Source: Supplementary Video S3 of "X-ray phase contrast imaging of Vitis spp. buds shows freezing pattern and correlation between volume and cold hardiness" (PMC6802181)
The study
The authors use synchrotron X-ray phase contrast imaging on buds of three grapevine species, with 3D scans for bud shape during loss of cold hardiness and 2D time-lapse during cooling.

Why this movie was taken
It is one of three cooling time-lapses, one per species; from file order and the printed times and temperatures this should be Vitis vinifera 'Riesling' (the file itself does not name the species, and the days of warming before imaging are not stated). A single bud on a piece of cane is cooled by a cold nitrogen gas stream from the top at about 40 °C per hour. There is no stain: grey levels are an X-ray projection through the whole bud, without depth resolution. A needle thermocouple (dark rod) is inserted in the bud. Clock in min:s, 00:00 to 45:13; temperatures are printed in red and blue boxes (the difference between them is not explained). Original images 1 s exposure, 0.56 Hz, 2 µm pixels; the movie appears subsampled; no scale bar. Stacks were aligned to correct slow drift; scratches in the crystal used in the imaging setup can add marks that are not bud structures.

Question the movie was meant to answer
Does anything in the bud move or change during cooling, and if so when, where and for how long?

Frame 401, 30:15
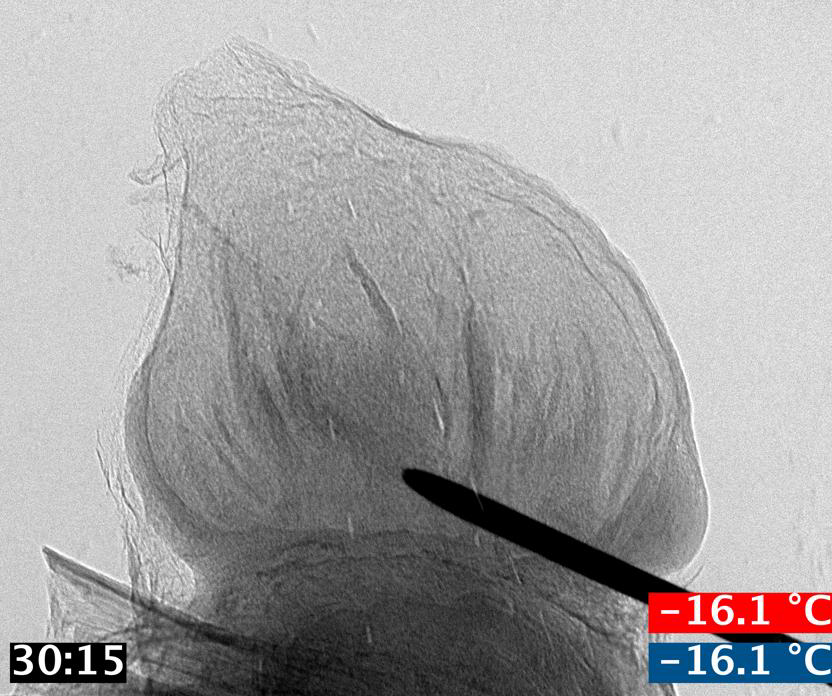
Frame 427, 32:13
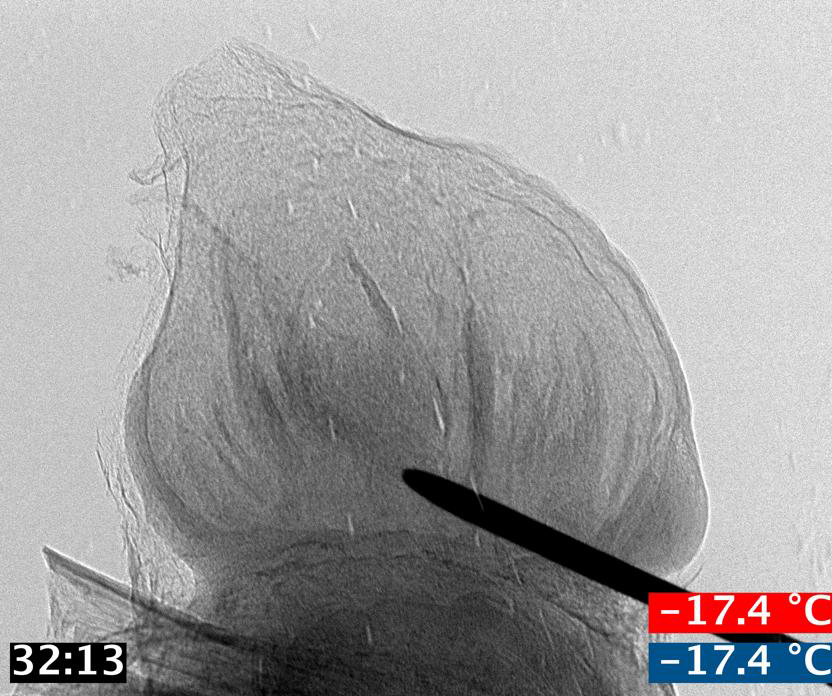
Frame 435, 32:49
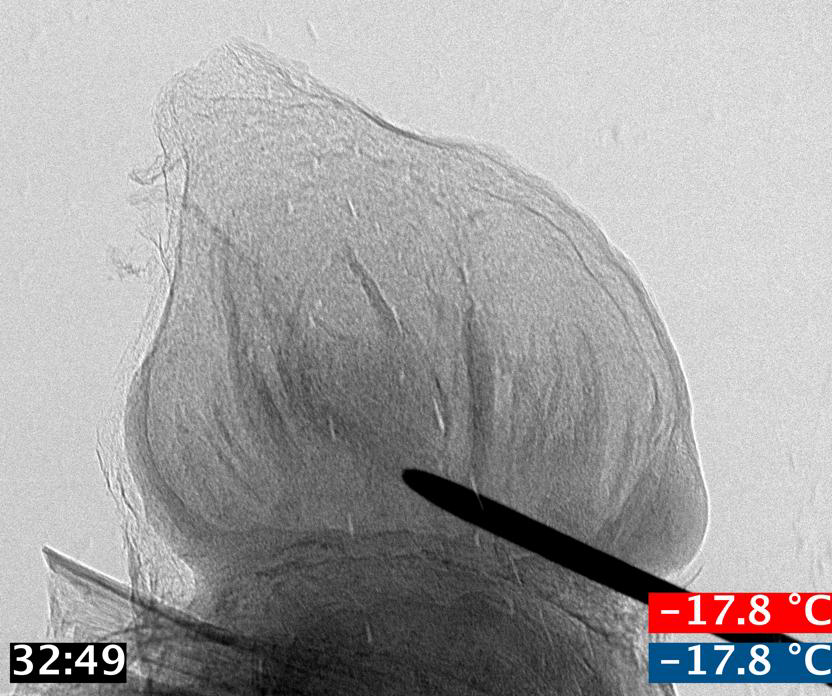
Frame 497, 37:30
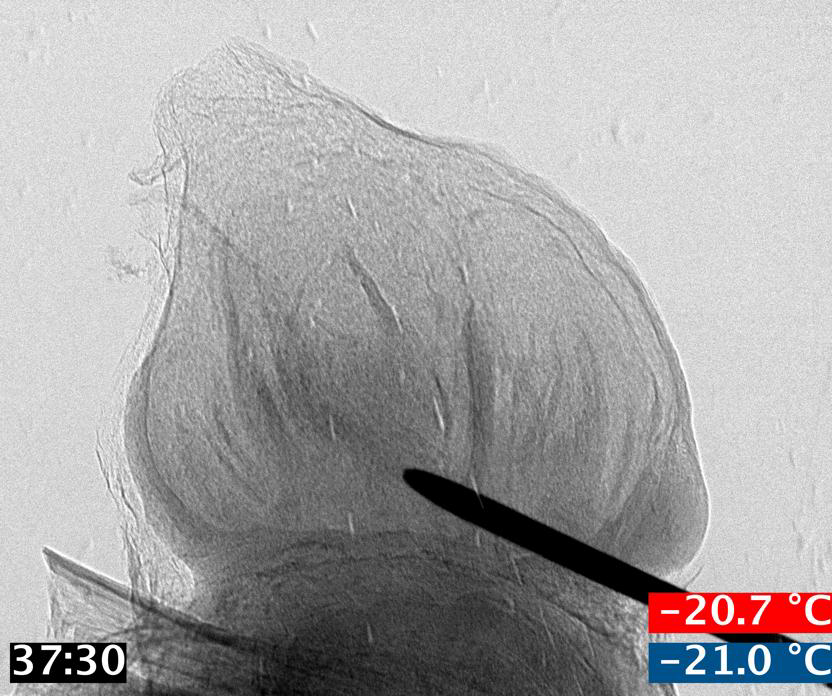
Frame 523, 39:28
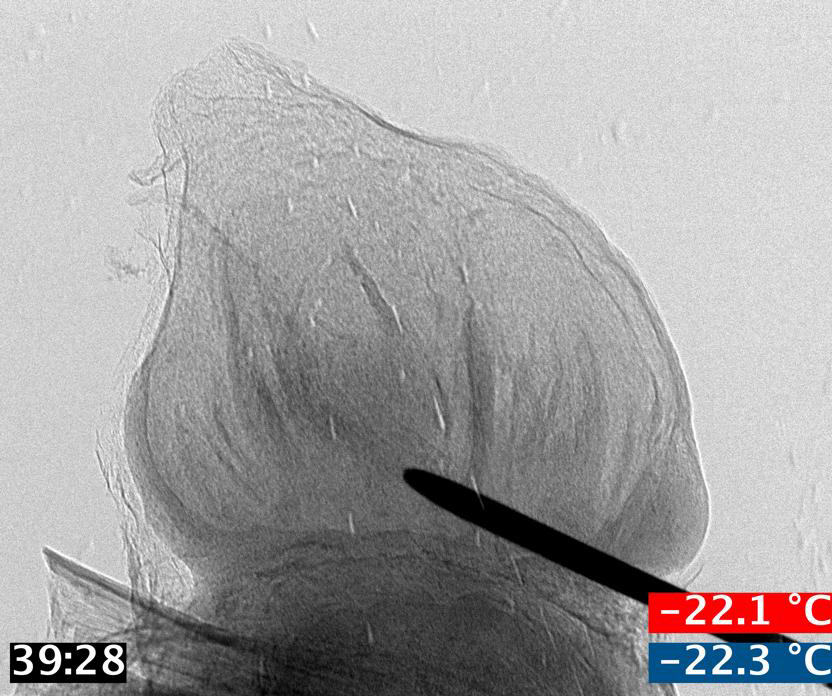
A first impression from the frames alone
Second centre swells about 20 s after the core, while the tissue at the needle is warming. The core moves from about 33:30 and the second centre, probably a lateral bud, from about 33:50. Red rises from −18.3 to −17.5 °C between 33:30 and 33:57, so the second event begins during rewarming near the needle. Ice nucleation becomes less likely as temperature rises, so independent temperature-driven nucleation just then would be a coincidence unless the second bud stayed colder than the needle. This favours a connected trigger: ice growing through tissue from core to lateral bud, ice along the wound track of the needle that runs past both, or mechanical disturbance from the first expansion. If ice crosses through tissue, the supercooled axes in this compound bud would not be fully isolated from one another, which matters because secondary buds are the vine's reserve. The 20 s delay sets the travel time.

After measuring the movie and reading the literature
Second grape bud swells seconds after the first
In one Riesling winter bud cooled to about −18 °C, a separate patch of tissue beside the main bud, probably a reserve bud, starts to swell about 20-25 seconds after the main core, but nothing in the movie shows that ice spread from one to the other.

A grape winter bud is a compound bud: a primary bud flanked by smaller reserve buds. It survives cold by keeping its water liquid well below zero. Whether one member freezing sets off its neighbours matters, because reserve buds replace a dead primary.

The test that the connected reading most needs, tissue between the two freezing first, was not passed. Base tissue under the core starts after the second centre; two other base areas are undecided; the strip between the centres never expands; and tissue under the needle cannot be measured.

The observation itself holds, in 1 of 1 Riesling movie. Measured as local expansion, the core is still until frame 443 and swells from 33:30. A second, separate patch to its right is still through 33:48 and swells from 33:52-33:57. The delay is 21 s by curve fit and 23-27 s by first changed frame. The second step is nearly twice the largest value among over 145,000 overlapping pre-freezing measurements. It is not tissue merely shoved by the core: the strip between is squeezed first, then a new patch opens beyond it. Its place and outlines match a lateral bud in the paper's tomography. That it is one, and that swelling means ice, are inferences.

The close timing is suggestive only. It equals about a quarter of a degree of cooling, while in the one comparison bud, V. amurensis, the second warming came 7 min and about 5 °C later. V. riparia showed no separate second centre. So 0 of 2 other movies repeat it. The rewarming argument is weak: the printed temperature is straight segments, and the needle does not report the temperature of the second patch.

The left lobe, nearer the core and also squeezed, shows only a small step about 2 min later at its outer edge, and later still inside. This counts against a simple push and against ice spreading evenly with distance. It leaves a one-sided path, the needle wound (the needle lies on the side that froze), or coincidence. The same method follows a moving front in V. amurensis, so the lack of one here counts, within the unmasked area.

The paper mentions only a slight expansion of the Riesling bud's centre; its freezing figures treat the other two species, and Fig 1 gives one freezing value per bud. Infrared work on other woody buds found separate nucleation inside each bud. New here is the located, timed second centre in one bud.

I put a connected trigger at 45% (needle 23, tissue 22) and independent freezing at 38%. Full-rate images, raw logger data and buds without a needle would decide.

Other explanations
1. Independent nucleation of a lateral bud of nearly equal hardiness, about 38%. For: S2 shows late separate freezing that the authors call independent; Neuner's group saw separate nucleation inside each bud; no front, and base tissue not earlier. In Fig 1 the thermal-analysis error bars for Riesling are about 1 °C or less (a check is Fig 4; Fig 1 is), so near-equal failure is not very unlikely. Against: the 0.24 °C spacing, but n = 1, and temperature at the second centre is unknown.

2. Mechanical or thermal disturbance from the core, about 7%. For: core swelling squeezes the gap just beforehand. Against: the left lobe is nearer and also squeezed (about −2e-3) but did not swell then; heat would make nucleation less likely.

3. Another part of the primary bud overlapped in projection, about 8%. For: no depth resolution. Against: its own nested leaf-like outlines, placed like the lateral bud in Fig 3.

4. Drift, scratches or passive push, under 2%. Against: local expansion 1.9 times the largest null value, persistent, with compression in the gap.

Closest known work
Nearest: PMC6802181 (source, opened): same movie, core event only; secondary bud freezing reported in V. amurensis, 7 min later, by temperature. Left as new: a second centre in the Riesling bud, located and timed at about 21-27 s, in one bud.

PMC6521125 (passages read): infrared of buds of 37 woody species; supercooled buds freeze after separate nucleation inside each, ice fills the bud within seconds and was never seen entering from the frozen stem. Differs: nothing on members of one compound bud in the passages read.

PMC10889910 (passages read): field-frozen grapevines; secondary buds survive more often than primaries. Differs: no timing.

PMC8045372 (searched for grape and secondary bud): MRI cooling device, nothing on this.

PMC5725666, PMC4373250, PMC9115472 (search abstracts only): ice barriers in spruce, supercooled florets in Rhododendron, barrier at the cranberry bud base.

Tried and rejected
Whole-frame differences: noise and flicker only. Per-block onset map of raw displacement: spoiled by a shared alignment jump at frame 442; replaced by relative motion and strain. Thermocouple shoulder: printed values are straight segments, so its absence means nothing. Front through the base: the area under the core starts after the second centre, two other base areas undecided. Front across the gap: no expansion. Bottom-to-top spread within the second centre: first frames 449, 450, 451 but intervals overlap, not established. My earlier statement that the left lobe stayed unswollen for over 2.5 min was too strong: its outer edge has a small step at frame 472. Late left swelling (515-598): cane and base also move, not interpreted. Clean localisation of the S2 secondary event by flow maps failed; the box test gives only a tentative place.

